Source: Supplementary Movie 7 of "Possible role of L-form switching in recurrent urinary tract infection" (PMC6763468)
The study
The authors work with bacteria from urine of older patients with recurrent urinary tract infection. They ask how these bacteria respond to antibiotics that target the cell wall, and whether the surroundings, including how well they protect cells osmotically, affect the response.

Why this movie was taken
Other movies use laboratory media with or without osmoprotection; this one tests urine itself. Walled E. coli of sequence type ST144, isolated from a patient, were placed on an agarose pad made with filtered urine (0.2 µm filter) from a healthy person, supplemented with phosphomycin (stated working concentration 400 µg/ml), which blocks synthesis of cell-wall precursors. Single-panel phase contrast time-lapse on a Nikon TiE microscope, stage at 30 °C; there is no fluorescent marker, and bacteria appear dark on a grey background. The file has 118 frames of 250 by 250 pixels. Frame interval, total duration and scale are not stated for this movie, and no clock or scale bar is visible in the frames supplied.

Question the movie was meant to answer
What happens over time to the shape, integrity, growth and division of these bacteria in urine containing phosphomycin?

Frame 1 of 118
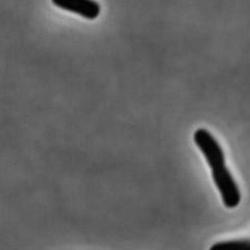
These E. coli are still intact, walled rods, and at least one was caught in the middle of division. Each cell is a turgid cytoplasm inside an inner membrane, a thin peptidoglycan mesh and an outer membrane. The mesh bears the turgor and imposes the rod shape, and growth requires new precursors to be inserted as old bonds are cut. Phosphomycin enters through sugar-phosphate transporters and blocks MurA, the first committed step in making those precursors. In other work, cells that keep growing and trimming their wall without fresh supply develop weak points, and then either lyse or, if the medium balances enough of the turgor, survive without a wall. Urine carries urea, salts and other solutes, so the test is whether it gives that osmotic support.

For now the wall is holding: the one cell fully in view has straight sides, rounded poles and a uniformly dark, dense body, with no bulge or loss of contents. Its waist at mid-cell shows that the division machinery had begun building a septum, which itself needs peptidoglycan, so whether it can finish is an early readout. Two neighbours, only partly in view, look equally dense. One frame cannot tell whether any cell is growing.

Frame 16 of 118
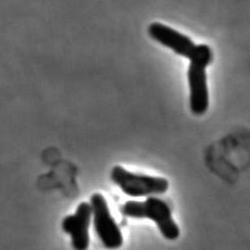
The cells kept growing without new wall precursors, and their walls are now failing. The dividing cell lengthened by roughly 40% with its waist unresolved, then bent there and pushed out a small dense bulge that has since enlarged. Septal wall, where cutting and synthesis are concentrated, is probably its weakest point. Cells brought into view by stage drift fail in similar ways: one bulges near its middle, another through its side wall, a third has a widening pale region, perhaps a bulge out of the focal plane or an internal fluid-filled space, and a fourth has a broad segment joined to a narrow arm.

Three others did not survive. One rod became a pale ghost first, and two rods lying against each other followed a few images later, one just after the other; each loss was complete between consecutive images. Their loss of phase density means the cytoplasm escaped; the round vesicle beside the first ghost is probably membrane extruded through a breach. So this urine does not save every cell, but the bulged survivors still hold their contents, suggesting that turgor is partly balanced. Whether they can leave their walls intact is still open.

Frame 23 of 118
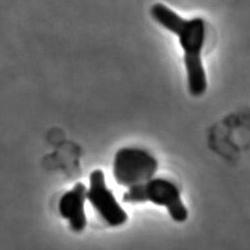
The bulged cells are now coming out of their walls by two routes. The cell with the pale central region lost its rod shape abruptly, between consecutive frames, becoming a broad, irregular body that then slowly rounded. Its wall probably gave way, letting membrane tension set the shape. It is less phase-dense, from water uptake, flattening or partial leakage, but far denser than the unchanged ghosts, so it has not emptied. Whether it is viable is unclear.

The others are escaping gradually. At the former division site and in two clustered cells, the dense bulge has grown while the remaining rod segments persist. One arm of the mid-bulged cell, and part of an arm of the former divider, have paled, perhaps as cytoplasm moves into the bulge. Thin, faint arcs now stand off several bulges, most clearly at the former division site; these are probably outer membrane lifting away over fluid-filled, enlarged periplasm. No cell became a ghost here, which fits partial osmotic support, and no division has completed.

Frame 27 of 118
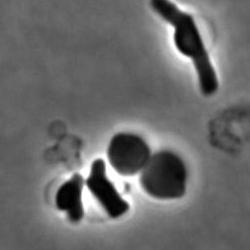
The mid-bulged cell has now left its wall, with its cytoplasm still inside a membrane. Its bulge swelled and rounded while both arms paled and one shortened, then by the next image the arms were gone and a single dense sphere remained. This supports the earlier idea that cytoplasm drains from the arms into the bulge. A small fragment left where one arm lay may be wall or envelope debris. The sphere then broadened, paled and became slightly angular on one side, probably by taking up water or flattening, though some leakage is possible; it remains far denser than the ghosts.

The cell that lost its rod shape earlier has kept its density and become nearly circular, as expected when membrane tension rather than wall sets the form. The former divider abruptly straightened, and its bulge now protrudes opposite the faint arc, perhaps because the weakened wall hinged or the cell rolled. The other two clustered cells changed little. No new ghost formed, and no cell divided.

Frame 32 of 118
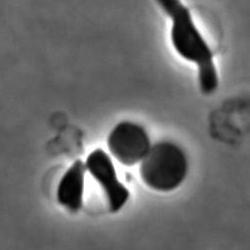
The three cells still held by wall remnants are continuing to lose their rod shape, as wall constraint probably gives way further with no new precursors. In the central clustered cell, the narrow arm was progressively absorbed into the adjoining swollen body, forming a rounded lobe. A waist now separates it from the broad opposite end, more likely where remaining wall still grips than a division site. Beside this waist a pale pocket bounded by a faint arc has widened, so this cell too has probably lifted its outer membrane over fluid. Its clustered neighbour is merging bulge and rod into one tapered body. At the former division site, the bulge quickly took over part of one arm, then broadened more slowly; the faint arc bordering it is wider and clearer, consistent with outer membrane lifted over an enlarged periplasm.

The newly escaped sphere lost its corner within a few frames and became circular with little change in size or density, so the corner was probably shape still relaxing. Both escaped cells keep their contents, supporting osmotic protection, but neither shows clear growth. No cell lysed or divided.

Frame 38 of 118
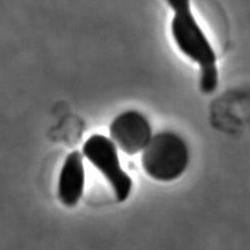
The two clustered cells still partly held by wall are enlarging as they move cytoplasm out of their remaining rod-like parts. In the central cell, the rounded lobe swelled steadily while the broad opposite end narrowed, with the dense body continuous through the waist. This one-sided transfer supports the idea that the waist is where remaining wall grips, not a division site. Transfer alone cannot account for it, because the whole dense body covers roughly a fifth more area at unchanged density, so growth or water uptake adds to turgor pushing cytoplasm toward the less constrained end. Its neighbour lost its blunt, irregular end and smoothed into a spindle while gaining about a tenth in area, as expected if local wall resistance is fading.

The former divider changed little: its bulge and short arm stay joined by a narrow neck, and the arc beside it still stands well off the body, consistent with a stable outer membrane over fluid-filled periplasm.

Neither escaped cell enlarged; the smaller is slightly paler and still not perfectly circular. Nothing lysed or divided.

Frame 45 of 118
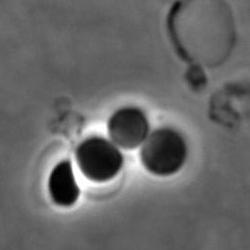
The former divider has lysed, so its slow escape ended in death. Between two consecutive images its bulge and short arm lost their density, leaving a thin, dark curved strip and a small knob, probably collapsed inner membrane, wall and residual cytoplasm. The arc beside it persisted as a large, pale, rounded outline, strong support for outer membrane over fluid-filled periplasm: that compartment outlasted the cytoplasm. Stability of the arc therefore did not mean the cell was safe.

The central clustered cell took the other route. Its waist slowly softened, then vanished in one step as the body became a broad oval and next a nearly round, still dense cell, probably because the last gripping wall gave way. This argues against division. The rounding body spread into its arc-bounded fluid pocket, which shrank to a thin crescent, so the pocket's fluid can be displaced by cytoplasm. Its neighbour shortened and widened, flattening on the side facing the newly rounded cell, perhaps from contact through their envelopes.

The two earlier escapees keep their contents without clear growth; the smaller is now rounder. No cell divided.

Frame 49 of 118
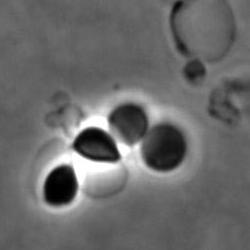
The central clustered cell has abruptly enlarged the fluid space beneath its probable outer membrane, pushing its cytoplasm to one side. It stayed nearly round until the last step, when its dense body became a pointed half-lens while the pale compartment widened sharply. The compartment's outer boundary moved much less than the cytoplasm's edge, so the space grew mainly at the cytoplasm's expense, probably by water or solute entering the periplasm, perhaps with a tear in residual wall. Its paler centre could mean partial leakage, but the bright halo also allows a thicker, compacted body; it has not become a ghost.

In the same step, the smaller escapee flattened on the side facing this cell and gained a corner, suggesting mechanical coupling through their envelopes. The other clustered cell drew to a point, then rounded into a dense droplet, as wall constraint faded. The lysed divider's residual knob became rounder and its strip thinned, probably membrane remnants relaxing. No cell divided.

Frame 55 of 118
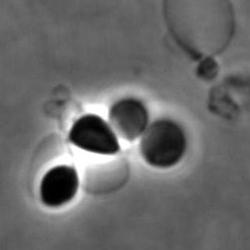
The central cell is recovering from its sudden compression, so that episode was not the start of lysis. Its half-lens refilled and lost the paler centre in the first step, then broadened more slowly, mainly away from the fluid compartment. The uniform darkness makes substantial leakage unlikely and favours an intact inner membrane regaining water and volume. The compartment kept nearly the same size and the cytoplasm's edge along it remains flattened, so the enlarged periplasm probably still presses on the body. Some biosynthetic growth is possible, but the fast first step looks more like reswelling.

The neighbouring droplet gradually blunted its point and broadened while staying dense, as expected when wall constraint fades. The smaller escapee keeps its corner, so the mechanical coupling persists.

In the lysed divider, the residual strip abruptly withdrew along the outer-membrane outline toward the knob, probably collapsed inner membrane or wall losing its attachment. No further cell lysed or divided.

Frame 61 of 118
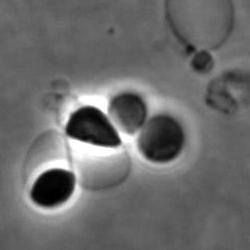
The tapered neighbour is now enlarging the fluid space beneath its probable outer membrane, as the central cell did earlier, but gradually rather than in one jump. Its dense cytoplasm turns and shifts toward the far end of the envelope while the pale compartment behind it widens. The arc itself moves outward only slightly, so the cytoplasm is mostly being displaced within its envelope. Water or solute entry into the periplasm probably drives this, so fading wall constraint need not explain all of the cell's recent reshaping. Its uniform density argues against leakage.

The central cell lengthens slightly along its flattened side and its pointed end sharpens. Small notches appear on the inner edge late in the interval, perhaps inner membrane buckling or detaching from wall fragments; they do not amount to division.

In the lysed divider, the last of the strip condensed early into a small dense remnant beside the knob, while the outer-membrane outline held. Both escapees stay dense without clear growth. Nothing further lysed or divided.

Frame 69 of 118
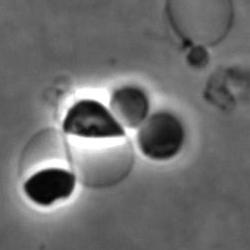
The two cells with enlarged periplasms are expanding their envelopes while folding or denting their inner membranes, and they keep most of their dense cytoplasm. The central cell's fluid compartment deepens by roughly a sixth and widens, although its dense body also grows by about 5%, so cytoplasm is not simply being displaced. Water entry is possible; in spheroplasts of a related enterobacterium, outer membrane made faster than inner membrane leaves a large periplasm (PMC7264237), which may apply here. Its small notches develop into a persistent pale, curved zone with a dark knot inside it, just behind the flattened edge. This supports local inner-membrane infolding, perhaps enclosing periplasmic fluid as a vacuole, although thickness differences could also alter phase density. The body lengthens by roughly a tenth along that edge, which straightens.

Its tapered neighbour broadens and develops a dent on the side away from its large fluid compartment. The dent begins early, deepens, then persists, so it is probably a second site where inner membrane is pulling away from the envelope or a wall fragment.

The smaller escapee softens its corner and has become paler than it was on escape, suggesting slow loss of contents or flattening, while the larger keeps its size and density. No further cell lysed or divided.

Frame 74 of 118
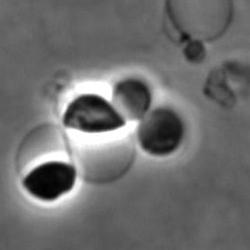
The central cell's inner membrane is relaxing outward along the side that faces its enlarged periplasm. Its straight edge gradually bows into the fluid compartment while the pointed end draws back from it. Rebalanced pressure across the inner membrane, or release from a wall fragment, could explain this. The compartment stays wide, so the cytoplasm is being reshaped more than it is reclaiming space. The dark knot merges into a dark band by mid-interval, yet a broader, more diffuse pale zone remains. Any fold was therefore being remodelled; an internal fluid-filled vacuole is still possible, as is a thinner region of cytoplasm.

The tapered neighbour's dent loses its sharp notch early and becomes a shallow hollow, while its body fills out slightly and stays very dense. My earlier reading of a stable detachment site now looks less likely than a reversible buckle. Both escapees keep their contents, with no clear growth. No further cell lysed or divided.

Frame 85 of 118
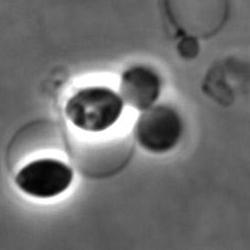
The central cell's inner membrane is rounding up while the fluid-filled pocket inside it becomes better defined. Its pointed end retracts and its flattened side bows outward mostly in the first step, then the body settles more slowly into a fuller oval, as expected if tension or pressure pulling on the membrane eases. Inside, the small pale patches near one end give way to a more central pale spot with a curved dark border, and later a dark core. This favours a vacuole or infolded membrane over merely thin cytoplasm, although the connections are unresolved. The rest stays dense, so there is no sign of major leakage.

The tapered neighbour loses its dent by mid-interval and becomes a smooth lens, strengthening the reversible-buckle reading. Its outer-membrane outline widens slightly. The smaller escapee shifts away from the central cell, probably pushed by the rearranging envelope, and gains a small dark spot at its edge.

The slightly fuller bodies could reflect growth or reswelling. No further cell lysed or divided.

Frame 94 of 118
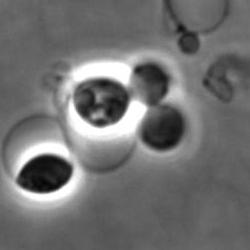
The central cell is dividing its interior into several fluid-filled and dense parts while its body rounds up. The single pale spot with a dark core breaks up gradually: its core merges with the surrounding cytoplasm, pale patches form nearer the compartment-facing edge, and a rounded dense lobe becomes sharply bordered beside them. This strengthens the case for vacuoles or deep inner-membrane folds, perhaps made from excess membrane, although lobes overlapping in depth could look similar. The body becomes fuller by roughly a tenth, mainly across its short axis, while its fluid compartment stays nearly the same size. Reswelling explains this at least as well as growth, and nothing suggests bulk leakage.

The tapered neighbour changes from a symmetric lens to a lopsided dome with one sharp end, still very dense, and its outer membrane bulges slightly further out. Both escapees shift outward, probably pushed by the rounding central cell, without clear enlargement. Nothing further lysed or divided, and internal partitioning has not produced a daughter cell.

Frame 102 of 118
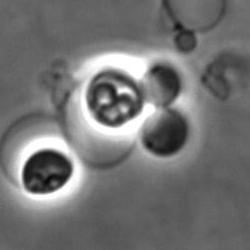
The central cell is filling internal compartments with fluid, so its cytoplasm now sits mostly in a dark shell and the walls between them. One pale patch first rounds into a sharp, clear sphere; then, within about two images, the neighbouring lobes and a crescent under the cell edge also clear. The lobe I called dense now has a pale lumen and dark rim, favouring a membrane-bound vacuole over overlapping cytoplasm. Infolded inner membrane probably captures periplasmic fluid, and water follows solutes. The body grows fuller by roughly 15%, which vacuole filling can explain without biosynthetic growth. Thinning or partial leakage remains possible, but the intact rim shows it has not simply lysed.

The tapered neighbour loses its sharp end and rounds up, while pale pockets around a dark fold appear on the side away from its fluid compartment, suggesting the same process at an earlier stage. The rounding central cell pushes the smaller escapee outward. The larger escapee gains a dark edge spot but no area, and its cytoplasm has begun to pale, even on the side away from its neighbours' halos. Nothing divided.

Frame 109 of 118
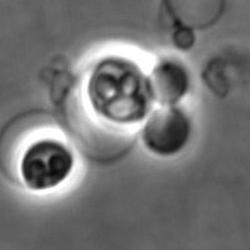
The central cell is rearranging its internal compartments, probably as vacuoles or infolded membranes shift, open or fuse. The first change is abrupt: within one image the pale lobes and crescent give way to one very clear pocket beside a grey, ringed lobe. A second rearrangement soon leaves two dark-rimmed lobes above a broad, pale compartment, which then slowly widens as the lobes' sharp bright spots fade. Such fast changes fit movable membranes better than growth, though rotation or focus could contribute. The body becomes roughly a quarter larger while its rim pales and thins, consistent with water filling vacuoles. Gradual leakage is now a stronger possibility, but the cell has not collapsed.

The tapered neighbour more gradually turns its folded pockets into two rounded, dark-rimmed lobes, supporting the same process at an earlier stage, and fills out slightly while its cytoplasm stays dense. The swelling central cell pushes the smaller escapee further outward. Both escapees remain whole but do not enlarge, and the larger keeps paling slightly. These lobes are internal; no cell divides or lyses.

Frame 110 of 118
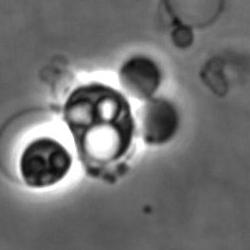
The central cell has probably burst the outer membrane that enclosed its fluid compartment, yet its inner membrane survives. Between these consecutive images the smooth arc disappears, the dense body shifts into the space it bounded, and small dark knots appear along the far edge, probably outer-membrane or wall remnants curling up. A separate dark speck nearby may be an ejected fragment.

The body is roughly a third larger in projection, too abruptly for growth; release from confinement probably let it flatten or take up water. The rim is dark again, so the gradual leakage I suggested now looks unlikely, and the earlier paling probably came mostly from thickness or focus. The two lobes and broad pocket remain and look clearer and sharper, so they are probably sealed vacuoles, no longer open to the periplasm.

Both escapees swing into the vacated space, the smaller one farther, confirming mechanical coupling. The tapered neighbour keeps its own envelope but gains a blunt corner facing the central cell. No cell divided.

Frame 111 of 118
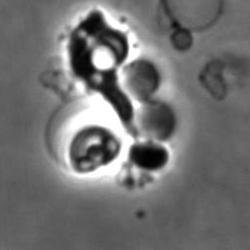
The central cell has broken into at least two cytoplasmic bodies, the first division-like event in this movie. Within one image it surged past the escapees as a lobed mass with a tapering tail, leaving a separate dense oval near the envelope remnants. A faint strand runs from the tail toward the oval, but any remaining link is unresolved. Without wall or outer membrane to restrain it, excess inner membrane was probably drawn out and pinched. This resembles the extrusion and scission by which wall-deficient bacteria proliferate in other work, though simple mechanical tearing is possible.

Both bodies are very dark, arguing against bulk leakage. The mother's large vacuole is smaller but still sharply bounded, supporting a sealed compartment. Surrounding specks are probably shed envelope.

The tapered neighbour, still inside its outer membrane, moves into the vacated space; its vacuoles rearrange and its cytoplasm pales, through filling, flattening or partial leakage. Whether the oval body is viable or carries DNA is unknown.

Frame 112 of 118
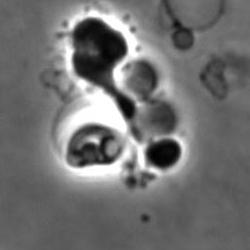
The central cell's membrane is relaxing into rounder, partly pinched-off bodies, with no wall to oppose its tension. The detached oval moves about half its length away and rounds up, and a clear gap now parts it from the strand's tip, so the separation looks complete. The mother's tail, a fairly even cylinder one image ago, now has a narrowed neck, a dense bead and a fainter segment beyond it. This resembles the pearling of a membrane tube under tension, and could yield more small bodies, though none has visibly detached. In other work, wall-less Listeria make such beads on membrane strands as potential progeny (PMC5123018).

The mother also loses its sharp vacuole within one image, becoming smoother and darker with only a faint patch inside. My sealed-vacuole reading may need revising: the compartment probably opened outward and emptied, adding membrane to the surface, unless rotation has hidden it. Both bodies remain dense, so bulk leakage is unlikely.

The tapered neighbour's vacuoles rearrange into a clearer dark-rimmed lobe while its far outer-membrane outline draws in slightly. Both escapees remain whole but are clearly paler than the mother and its fragment, partly because bright halos from the bodies beside them overlap them.

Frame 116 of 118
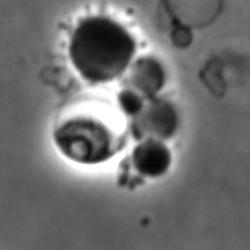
The central cell has now pinched off the tail's bead as another separate body, so one wall-deficient cell has fragmented into several. Within one image the neck breaks, the mother pulls in its stump and loses its lobes, and the bead and the fainter segment beyond it stay behind with gaps between them. This strengthens the pearling interpretation: membrane tension probably drives scission without a septum. Mother, bead and the earlier detached oval then round more slowly, each still dense. The oval broadens and pales slightly, probably by flattening or taking up water. The mother's vacuole does not return, supporting its opening outward. Whether any fragment carries DNA or can grow is unknown.

The tapered neighbour holds its dark-rimmed vacuoles for several images, the largest slowly widening, then abruptly rearranges. Its body shifts to the far end of its envelope, the large vacuole disappears and one ringed lobe remains, with a thin grey remnant behind. The vacuole probably opened into the periplasm, though rotation could hide it. Neither escapee lysed or divided.

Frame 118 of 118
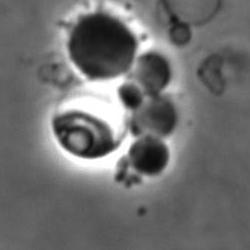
The tapered neighbour is still remodelling its inner membrane inside an intact outer envelope. A fluid-filled crescent clears quickly around its ringed lobe and then persists, while the lobe widens slightly. This looks like a membrane-bound lobe nested within a vacuole, so my earlier idea that the large vacuole had emptied into the periplasm is weakened; it may have refilled or been hidden by rotation. In other work, Listeria L-forms nest vesicles inside fluid-filled internal vesicles in this way (PMC5123018). The cytoplasm also spreads along the envelope toward the grey remnant and tapers to a sharp tip, suggesting that the remnant is a membrane connection.

The central mother cell becomes slightly broader and a little paler, probably by flattening or taking up water. Its fragments remain separate and dense, supporting completed scission. The two early escapees are whole but markedly paler than when they escaped, without having enlarged, so they have probably lost contents slowly. Nothing further lyses or divides.

Overall, phosphomycin in this urine killed some cells, but others stayed intact as wall-deficient bodies, probably with partial osmotic support. Two enlarged for most of the movie, and one of these fragmented without a septum; biosynthetic growth and fragment viability remain unproven.

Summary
E. coli need fresh peptidoglycan to contain turgor while growing. With phosphomycin blocking precursor supply, the rods in frame 1 lengthened, bulged at mid-cell or through side walls, and by frame 10 three had become ghosts. Two cells lost their rod form and escaped as dense bodies (frames 19 and 26), then stayed whole without enlarging but gradually paled. The former divider lysed at frame 40, leaving its probable outer membrane as an empty outline. Two clustered cells lost their rod shape more slowly while fluid collected beneath that membrane (from about frame 20, deepest near frames 74–79), enlarged, then acquired vacuole-like compartments (clear by frame 109). At frame 110 the central cell's outer boundary disappeared; at frame 111 it surged out and shed a dense oval, and at frame 113 its pearled tail released a bead. At frame 118 its neighbour remained vacuolated inside its envelope. Urine solutes probably balanced enough turgor for some inner membranes to survive. Times are frame numbers, because the interval is unknown.

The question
The movie answers this partly. Shape is clear: walled rods (frame 1) bulged and became rounded, wall-deficient bodies (frames 16–49). Integrity is also clear: some cells lysed (frames 7–10 and 40), but others kept their membranes to frame 118, two dense and two fading. Enlargement is clear only in the two clustered cells: the central cell's area rose about 1.7-fold between frames 19 and 48, fell by a quarter at frame 49, then doubled from frame 55 to 109, and its neighbour's roughly doubled from frame 48 to 108. The rise before vacuoles formed, at kept density, makes growth likely, but water uptake and flattening contribute. No septal division finished; one cell fragmented without a visible septum (frames 110–113). Companion movies of the same isolate in phosphomycin support osmotic protection: on non-osmoprotective medium every rod that stayed in view lost its contents within about nine images, whereas on osmoprotective medium wall-deficient bodies persisted and split. Those media differ from urine in more than osmolarity, so urine's specific protective role, fragment viability and repeated division remain unshown.

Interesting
First, cells with an enlarged fluid space beneath a probable outer membrane kept enlarging, whereas both early escapees, with no visible space, did not enlarge and slowly paled. Retained envelope might support metabolism or prevent leakage, or the escapees may have been damaged on exit. In spheroplasts of a related enterobacterium, a large periplasm arises when outer membrane is made faster than inner membrane (PMC7264237), so the space may itself be a sign of active synthesis. Confidence is low, with two cells each. Label both membranes and track volume with a membrane-potential dye.

Second, the central cell's vacuoles disappeared around the time it surged out and fragmented (frames 110–113). They may store membrane that, once opened, supplies surface for scission; excess membrane synthesis is what drives division of E. coli without walls in other work (PMC4244569). Confidence is moderate for membrane-bound compartments, low for this role. Use membrane dye, a periplasmic fluorescent protein and three-dimensional imaging.

Third, fragmentation followed within one image of the outer boundary's disappearance, suggesting that the outer membrane mechanically restrains the wall-deficient cell. Confidence is moderate on timing, low on cause from one event. Image many wall-deficient cells with a labelled outer membrane and ask whether its rupture always precedes fragmentation. A DNA label would show which fragments carry a chromosome.

